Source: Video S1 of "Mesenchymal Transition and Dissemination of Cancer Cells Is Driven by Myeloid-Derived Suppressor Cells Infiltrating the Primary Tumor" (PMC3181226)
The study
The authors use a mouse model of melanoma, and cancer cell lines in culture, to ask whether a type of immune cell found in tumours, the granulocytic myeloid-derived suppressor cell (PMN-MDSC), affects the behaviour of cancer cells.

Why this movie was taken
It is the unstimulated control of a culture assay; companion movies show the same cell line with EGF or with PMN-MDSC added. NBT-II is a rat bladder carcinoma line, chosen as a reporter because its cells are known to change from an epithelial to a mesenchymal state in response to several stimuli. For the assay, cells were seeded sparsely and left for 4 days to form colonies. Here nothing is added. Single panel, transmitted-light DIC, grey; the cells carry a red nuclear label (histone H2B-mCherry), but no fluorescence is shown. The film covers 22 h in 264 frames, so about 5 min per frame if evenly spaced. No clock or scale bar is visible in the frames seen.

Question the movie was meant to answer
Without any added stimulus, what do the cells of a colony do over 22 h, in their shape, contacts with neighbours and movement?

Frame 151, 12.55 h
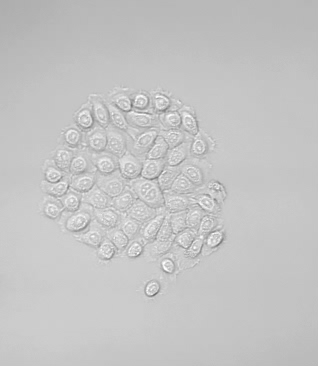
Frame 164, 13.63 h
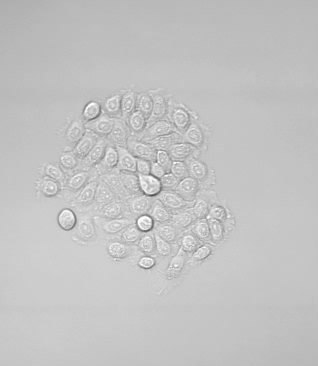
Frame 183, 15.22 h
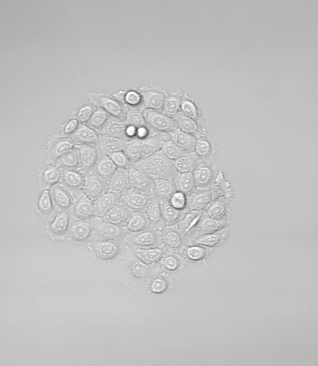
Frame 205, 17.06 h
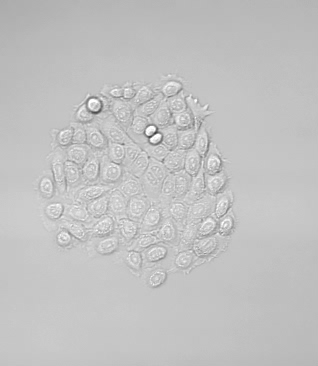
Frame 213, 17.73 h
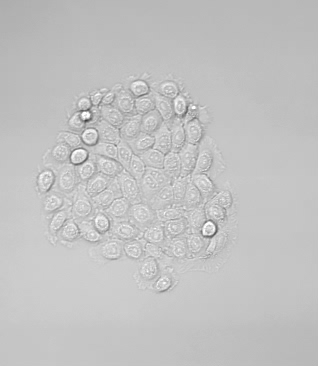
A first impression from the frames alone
A binucleate cell goes through three-way cleavage, sheds one small cell and becomes binucleate again. Seen: two apposed nuclei share one outline at 12.55 h. Both nuclear outlines vanish together at 13.22 h, a three-armed figure appears at about 13.6 h, and the cell cleaves into three lobes at 13.72-13.80 h. Two lobes merge by about 14.14 h. The large cell again shows two apposed nuclei from 15.22 h to the end, and a small separate cell stays alongside. Known: binucleate cells often carry extra centrosomes and can divide multipolarly. Inference: one furrow held and one regressed, so the binucleate state renewed itself while releasing a cell that probably has an abnormal chromosome set. That would be a stem-like way for one polyploid cell to keep seeding aneuploid cells into an otherwise orderly epithelium.

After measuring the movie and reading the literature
Two-nucleus cell splits three ways, two rejoin
In an untreated colony of rat bladder cancer cells, one cell with two nuclei splits into three parts, two parts rejoin as a two-nucleus cell and the third stays separate; this kind of faulty division is already known, and three other cells that appear to have one nucleus also split three ways within about two hours.

What is untested comes first. The film has no chromatin, spindle or membrane channel, and no product of this division divides again. Spindle poles, ploidy and any repeated 'renewal' therefore cannot be checked here.

The observation itself is right, for one cell (1 of 1 binucleate mothers followed). A large cell near the colony centre holds two apposed nuclei from the first frame. Both outlines vanish together between frames 158 and 159, a Y-shaped figure is visible at 162-164, and three bodies are present at 165. Two then join, and by 169-171 one outline contains two nuclei. The third stays behind a boundary with its own nucleus. The large cell stays binucleate to frame 264. No frames are duplicated, and focus and brightness show no step at the event. The third body is the smallest at birth, but its later nucleus is within its neighbours' range, so little DNA should not be assumed.

The best reading is tripolar mitosis of a binucleate cell with incomplete cytokinesis (about 90%). A bleb is unlikely, because the third cell has a nucleus. Whether the second furrow closed and reopened, or never closed, cannot be told at 5-min sampling.

The larger idea, a stem-like cell seeding aneuploid cells, is not supported. Several findings speak against treating the binucleate state as the key. Of about 59 divisions, four were three-way, and three of those mothers appear mononucleate. Two bodies rejoined in three of the four, but only one of these three ended visibly binucleate. All four fall within 2.1 h: 4 of 8 divisions in that window against 0 of about 51 outside (p = 0.007), a test chosen after seeing the data. A shared transient stress is possible, but the image record shows no matching step. The EGF movie had none clearly three-way in about 26, not significantly different (p = 0.31); the PMN-MDSC movie showed none on coarse inspection.

The source paper uses these movies for motility and, in the text searched and Figs 6, 7 and S7, reports nothing on such divisions. The nearest opened paper, PMC5355243, already describes binucleate cells formed by failed binucleate mitoses and by incomplete multipolar mitoses, and three-way division of a binucleate cell with unequal chromosomes. PMC13325660 reports spontaneous tripolar mitosis with cytokinesis failure. What remains is one clear untreated example in NBT-II. The unshown H2B-mCherry channel for all four events, and repeat colonies at different light doses, would test the rest.

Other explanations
(1) Third lobe is an anucleate bleb: it spreads and shows a nucleus with nucleoli; 0.02. (2) The two later nuclei lie in two cells with an unseen membrane: one outline, and the nuclei stay apposed and move together for about 6 h; 0.05; a membrane label would settle it. (3) Furrow never fully closed, rather than closed and regressed: changes wording within the main explanation; undecidable at 5 min. (4) Fusion of fully separated sisters: rejoining within about 10-20 min makes this unlikely; 0.05. (5) A shared transient stress made several cells tripolar (this concerns cause and can act with the main explanation): 4 of 8 divisions in frames 165-190 are three-way against 0 of about 51 outside; random draws give a span this short with p = 0.007, but the window was chosen after seeing the data. Against: no brightness, focus or shift step in the window; the largest shift of the film, 3.2 px, lies shortly before, in frames 145-156. 0.25, untested. (6) In the frame 167 and 170 cells the third body may be a large bleb, or nuclei may have merged; open.

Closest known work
Nearest: PMC5355243 (opened). Live imaging of human HBEC and MeT5A cells: binucleated cells arise from mononucleate mitoses, from failed cytokinesis of binucleate mitoses and from incomplete multipolar mitoses; a binucleate cell dividing in three gave unequal chromosome counts by FISH. Same class of event. Differs: asbestos treatment, human cells, FISH. Left as new: one untreated example in NBT-II, without chromosome data.
PMC13325660 (opened): spontaneous tripolar mitosis in MCF10A, about 1-2%, viable progeny, many polyploid through cytokinesis failure during or after tripolar mitosis. Same outcome without treatment; the passages read do not follow a binucleate mother.
PMC3208627 (opened): most induced binucleate cancer cells enter mitosis; multipolar division depends on p53.
PMC6721694 (opened): quotes 97% of binuclear HeLa cells forming tri- or tetrapolar spindles.
PMC2289843 (abstract only): near-random DNA distribution in multipolar mitoses.
Lead from memory, not found by search: Gisselsson et al. 2008, tripolar division with incomplete cytokinesis.

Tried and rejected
Automatic nuclear outlining worked for most single nuclei and failed for the apposed pair and two neighbours. The first three-body detector also flagged pairs of neighbouring bipolar divisions (frames 67, 160, 218, 237) and was replaced by a gallery read by eye. A cell chosen as a bipolar timing control (frame 167) was itself three-way. Apparent clusters in the EGF movie (frames 184-205, 234) were a bipolar pair beside another cell or overlapping cells. An apparent four-body cluster in the PMN-MDSC movie (frame 74) was two adjacent bipolar divisions. One run gave no output and was redone.

